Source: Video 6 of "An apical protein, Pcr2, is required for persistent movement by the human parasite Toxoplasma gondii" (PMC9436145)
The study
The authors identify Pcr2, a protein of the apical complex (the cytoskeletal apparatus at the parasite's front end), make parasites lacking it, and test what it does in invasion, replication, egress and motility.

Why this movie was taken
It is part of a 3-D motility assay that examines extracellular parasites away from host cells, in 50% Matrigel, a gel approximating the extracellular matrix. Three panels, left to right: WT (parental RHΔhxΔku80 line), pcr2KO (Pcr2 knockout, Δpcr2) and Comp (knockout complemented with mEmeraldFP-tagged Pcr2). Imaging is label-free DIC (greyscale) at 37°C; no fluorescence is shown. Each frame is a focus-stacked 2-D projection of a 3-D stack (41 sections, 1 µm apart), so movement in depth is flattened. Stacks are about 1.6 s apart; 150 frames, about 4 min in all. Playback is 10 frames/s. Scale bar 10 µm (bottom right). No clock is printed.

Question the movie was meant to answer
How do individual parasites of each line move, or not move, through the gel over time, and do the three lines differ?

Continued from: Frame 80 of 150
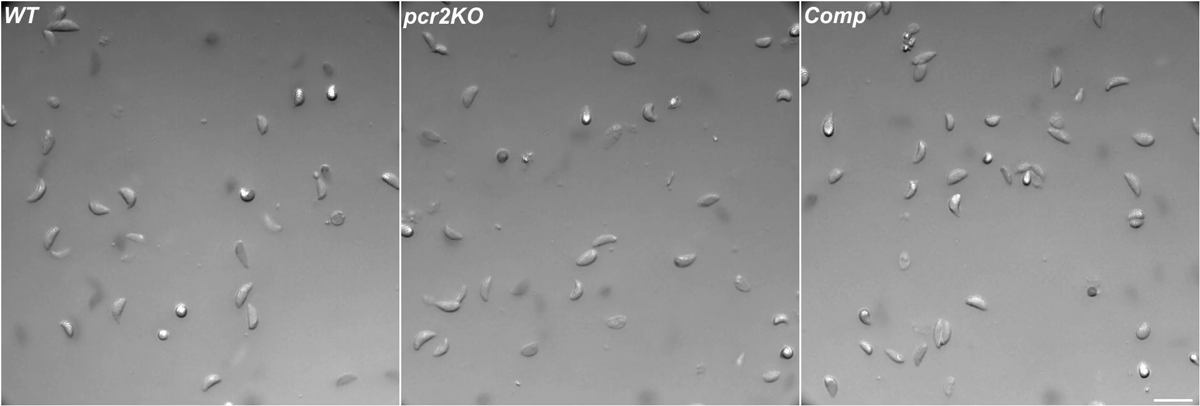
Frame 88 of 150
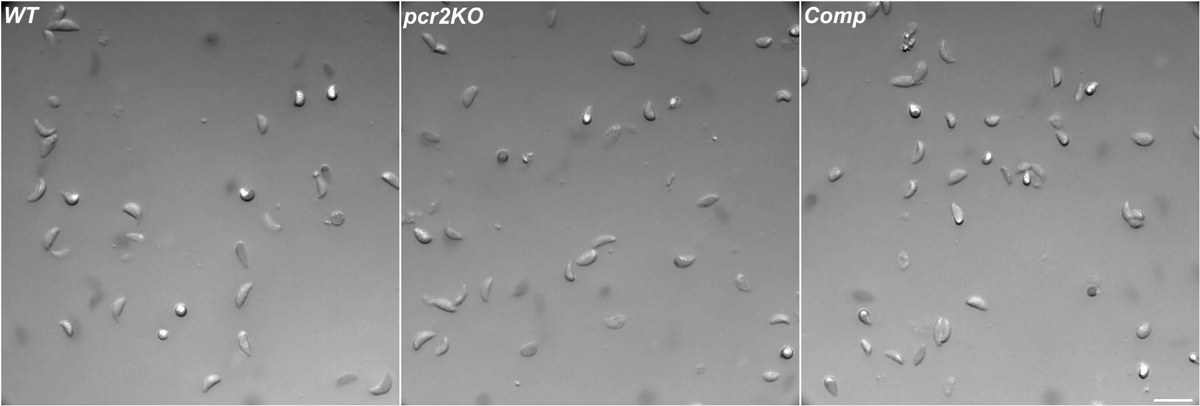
The complemented line again sustains the longest propulsion: over about 13 s, one parasite glides roughly 20 µm (over 1.5 µm/s) until it reaches a resting group. Its profile alternates between end-on and crescent along the way, as expected if each helical turn feeds directly into the next. Others cover about 7–9 µm, one ending against a rounded neighbour, and another rises out of blur.

WT parasites are also clearly active. One advances steadily for about 9 µm to a neighbour, and another pulls about 6–7 µm away from its partner. Of two nearby cells, one flips its curvature over about 7 µm, turns end-on and then stays put for the last 5 s; the other rolls through similar poses with about 4 µm of shift.

In the knockout, one cell makes an early shift of about 5 µm, meets a touching pair and stays there; another enters slowly at the edge. Most hold position. This fits a motor that starts but rarely keeps repeating its cycle without Pcr2, although contact could have stopped that run.

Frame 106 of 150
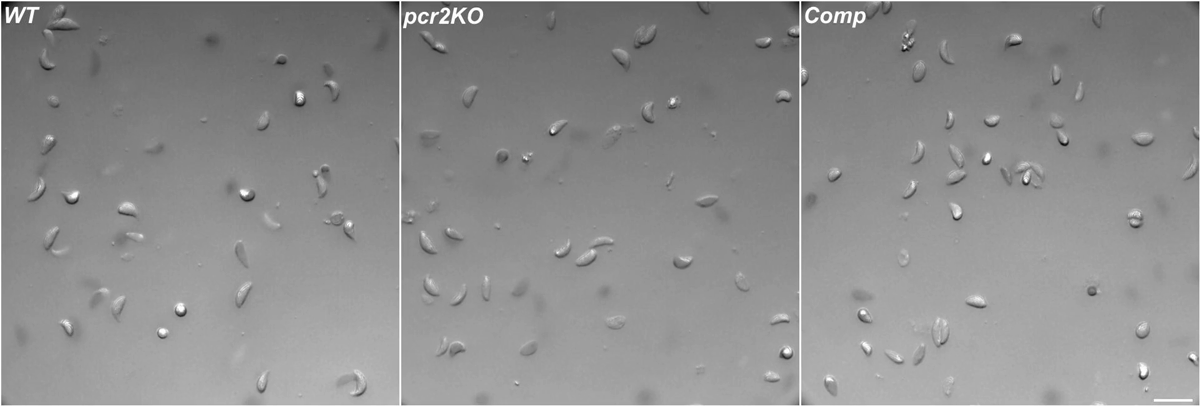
Gliding picks up in all three lines over these 29 s, and WT now sustains a run as long as Comp's. One WT cell leaves its neighbour, surges, then keeps going at a slower pace for about 29 µm in all (near 1 µm/s) before sinking out of focus. This tempers my earlier picture of WT as mainly intermittent. Another rests at the edge, then glides about 15 µm to a stationary cell.

In Comp, one parasite opens from compact to lengthwise and travels about 18 µm in 19 s, slipping past one resting cell to reach another.

The knockout is livelier than before. One cell waits about 15 s, then covers about 11 µm to overlap a neighbour; an end-on cell tips over and shifts about 8 µm; another crosses its neighbour by about 9 µm. These runs mostly follow rests and soon end. Initiation and thrust therefore survive without Pcr2; probably what weakens is repeated re-engagement of apical actin or adhesins, although contact could end some runs.

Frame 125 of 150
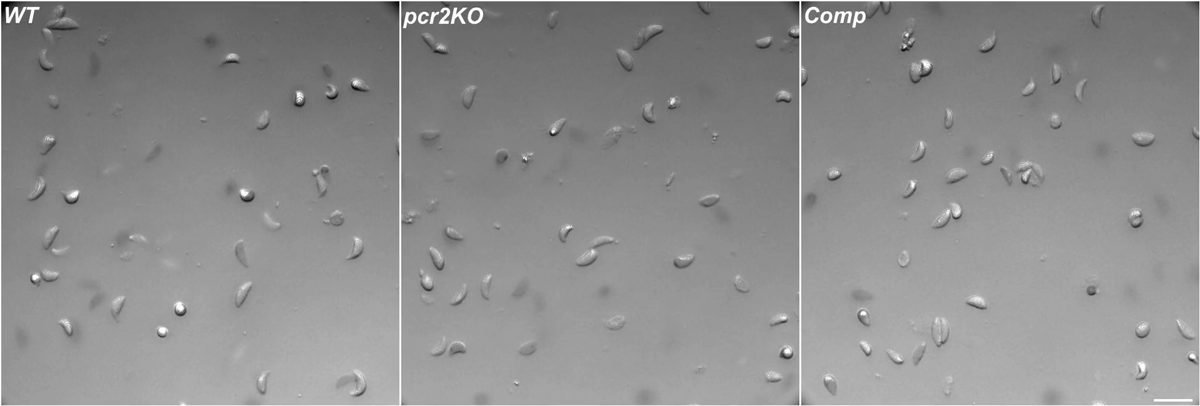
Complemented parasites keep propulsion going over these 30 s, while the knockout falls nearly quiet again. One Comp cell enters and glides about 23 µm in 14 s (near 1.6 µm/s) to a resting neighbour, where it stops advancing but keeps rolling, so its motor probably still generates force. Another crosses one resting cell and halts beside a second after about 16 µm, so contact can be passed or can coincide with the end of a run. Two others rest for at least 14 s, then travel 11–12 µm.

WT shows the same delayed engagement: an end-on cell waits about 14 s, then covers roughly 12 µm lengthwise. Another glides about 13 µm to meet an entrant, while a blurred cell fades, probably into depth.

In the knockout, the clearest shifts are about 4 µm, plus some turning. The livelier spell noted last time is not maintained, which fits sporadic engagement without Pcr2, probably irregular apical actin or adhesin supply, though hidden depth movement remains possible.

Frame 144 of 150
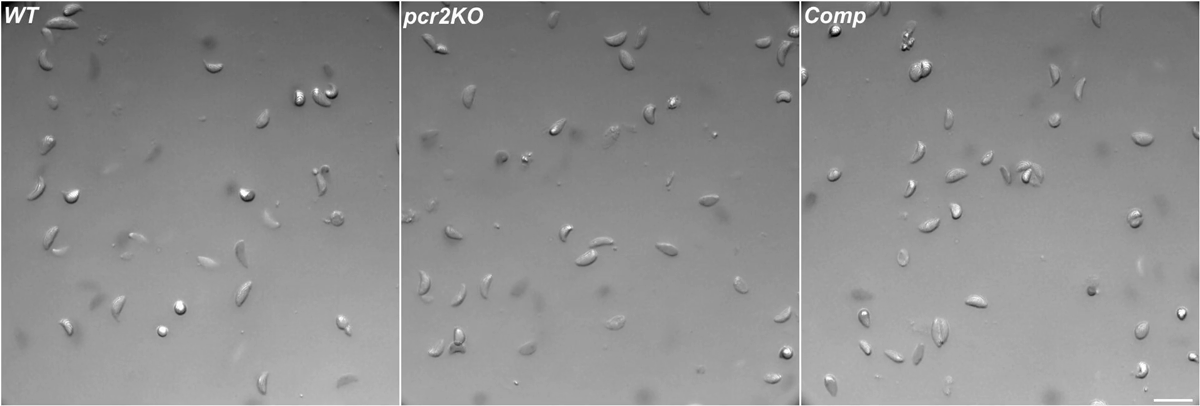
Without Pcr2 a parasite can still cover a long distance, but here it does so in instalments: one knockout cell travels roughly 20 µm in 30 s, about as far as the clearest WT run. It advances a few micrometres, barely moves for about 5 s, crosses a resting neighbour in a burst of about 10 µm, rests for about 10 s, then bursts again by about 6 µm until it overlaps another parasite. The motor re-engages each time, and contact need not end a knockout run. A second knockout pair separates late by about 8–10 µm, while another cell opens from compact to crescent almost in place. Most others hold position.

The WT cell cycles between crescent, spindle and end-on profiles as it advances, as helical gliding predicts. It too has a slow spell of about 6 s midway, though it keeps rolling, and it stops in the last 5 s. At one point its body narrows to a waist, as expected if it squeezes through a fixed ring of attachment to the gel (PMC9839348). Another WT cell crosses its neighbour by about 10 µm, then rests. In Comp, one parasite enters and covers about 15 µm before fading, probably into depth.

The stall and restart fit apical actin or adhesin supply that lapses and recovers, though WT cells pause too.

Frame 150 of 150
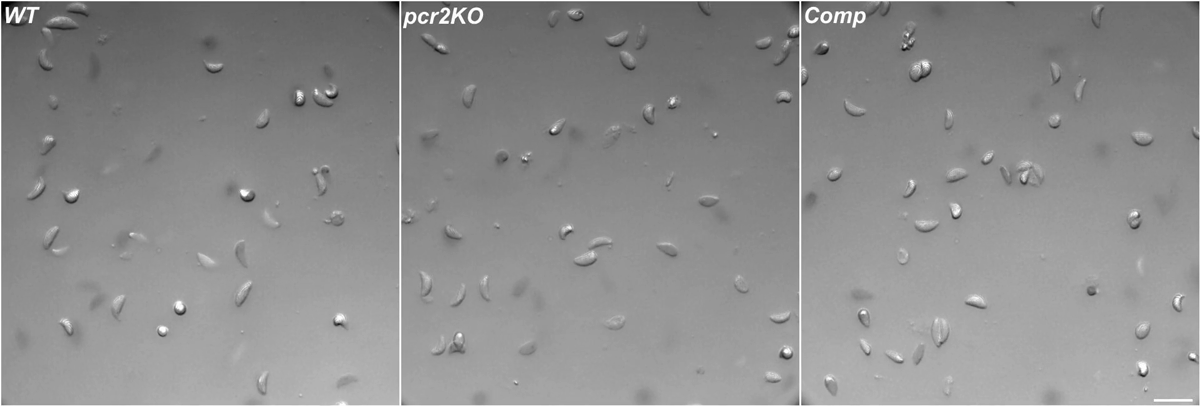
Complemented parasites still propel strongly as the recording ends, and one shows how long an intact motor can lie idle. A parasite that had kept its place since the recording began, nearly 4 min, stays almost still for one more step, then glides about 20 µm in the remaining 8 s, roughly 2.5 µm/s. Its crescent repeatedly flips curvature without a visible stall, so thrust and body rotation probably remain coupled throughout. Another rests, then shifts about 5–6 µm late, while an end-on cell opens into a crescent with only about 3 µm of shift.

Knockout cells mostly hold position: one enters at the edge beside a resting parasite, and a few tilt slightly. WT is quiet too, its clearest change being a lengthwise cell turning end-on almost in place, so neither stillness over 10 s nor even a rest of minutes identifies loss of Pcr2.

Across the movie, knockout parasites can start and move fast, and some go far by adding bursts together. Long uninterrupted runs look rarer, fitting a role for Pcr2 in keeping propulsion engaged, probably through apical actin or adhesin supply, which DIC cannot test.

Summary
*Toxoplasma* glides, from other work, when actin and myosin pull apically secreted adhesins rearward; in Matrigel its curved body corkscrews forward (PMC3906025). Here extracellular parasites of all three lines alternated rest, rolling and runs. One WT cell ran about 44 µm in the first 37 s and another about 44 µm between 10 and 59 s, neither with a clear stall. Two complemented cells each followed paths of roughly 75–80 µm between about 10 and 85 s, pausing only about 5 s. Knockout movers reached similar step speeds but kept stopping: between 80 and 168 s one covered about 32 µm with five rests of 6–18 s, and between 198 and 229 s another covered about 20 µm with rests of about 5 and 10 s. At about 70 s a WT crescent flipped curvature and back while advancing about 7 µm, fitting a helical turn. Complemented cells still made long runs late, one covering 20 µm in the last 8 s. Many cells in every line scarcely moved throughout.

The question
Largely. Of the parasites in focus at the start, similar fractions had left or reoriented by the end (about 16 of 31 WT, 12 of 32 knockout, 14 of 31 complemented), so knockout cells do start. They spend less time gliding: steps above 1.2 µm made up about 2.6% of knockout cell-steps, against 8.5% in WT and 6.9% in Comp. Among conspicuous movers followed individually, four of five knockout cells stood still for 64–79% of the time, whereas complemented cells did so for 12% or less; WT ranged from none to 56%. The defect is therefore best described as poorly sustained propulsion, and complemented cells resemble WT, consistent with rescue. Frames 1–54 show the contrast best; frames 51–106 and 125–144 show the knockout's stop-and-restart travel. WT pauses too, and was quiet in frames 144–150. With one field per line, hand-picked runs and flattened depth, the movie cannot establish rates for the lines or the molecular cause.

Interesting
1. Some parasites rolled or flipped curvature with little advance, in WT and complemented lines as well as the knockout. Torque and net thrust may be separable, perhaps through uneven adhesion. Moderately sure, because movement in depth could mimic this. Test: 3-D tracking of both poles with fluorescent apical markers, plus bead-displacement mapping in the gel.

2. Resting parasites in all three lines started abruptly, one complemented cell after nearly 4 min, and single knockout cells restarted again and again. Motility may switch between states, with Pcr2 affecting how long the active state lasts more than whether it begins. The restarts are clear; the Pcr2 interpretation is moderately supported. In other work, parasites lacking the adhesin MIC2 also moved in a stop-and-start pattern and formed no constriction (PMC9839348). Test: measure run and rest durations in many cells, score constrictions before each stop, and image calcium and actin reporters, with and without a calcium agonist.

3. Gliders slid past some neighbours but stopped beside others; one complemented cell stalled about 5 s against a rounded parasite, curled over it and went on. Contact might provide a surface to grip or an obstacle, or stopping there might be chance; overlap in projection may not be contact. Low confidence. Test: compare stopping rates at true 3-D contacts with simulated paths, and vary parasite density.

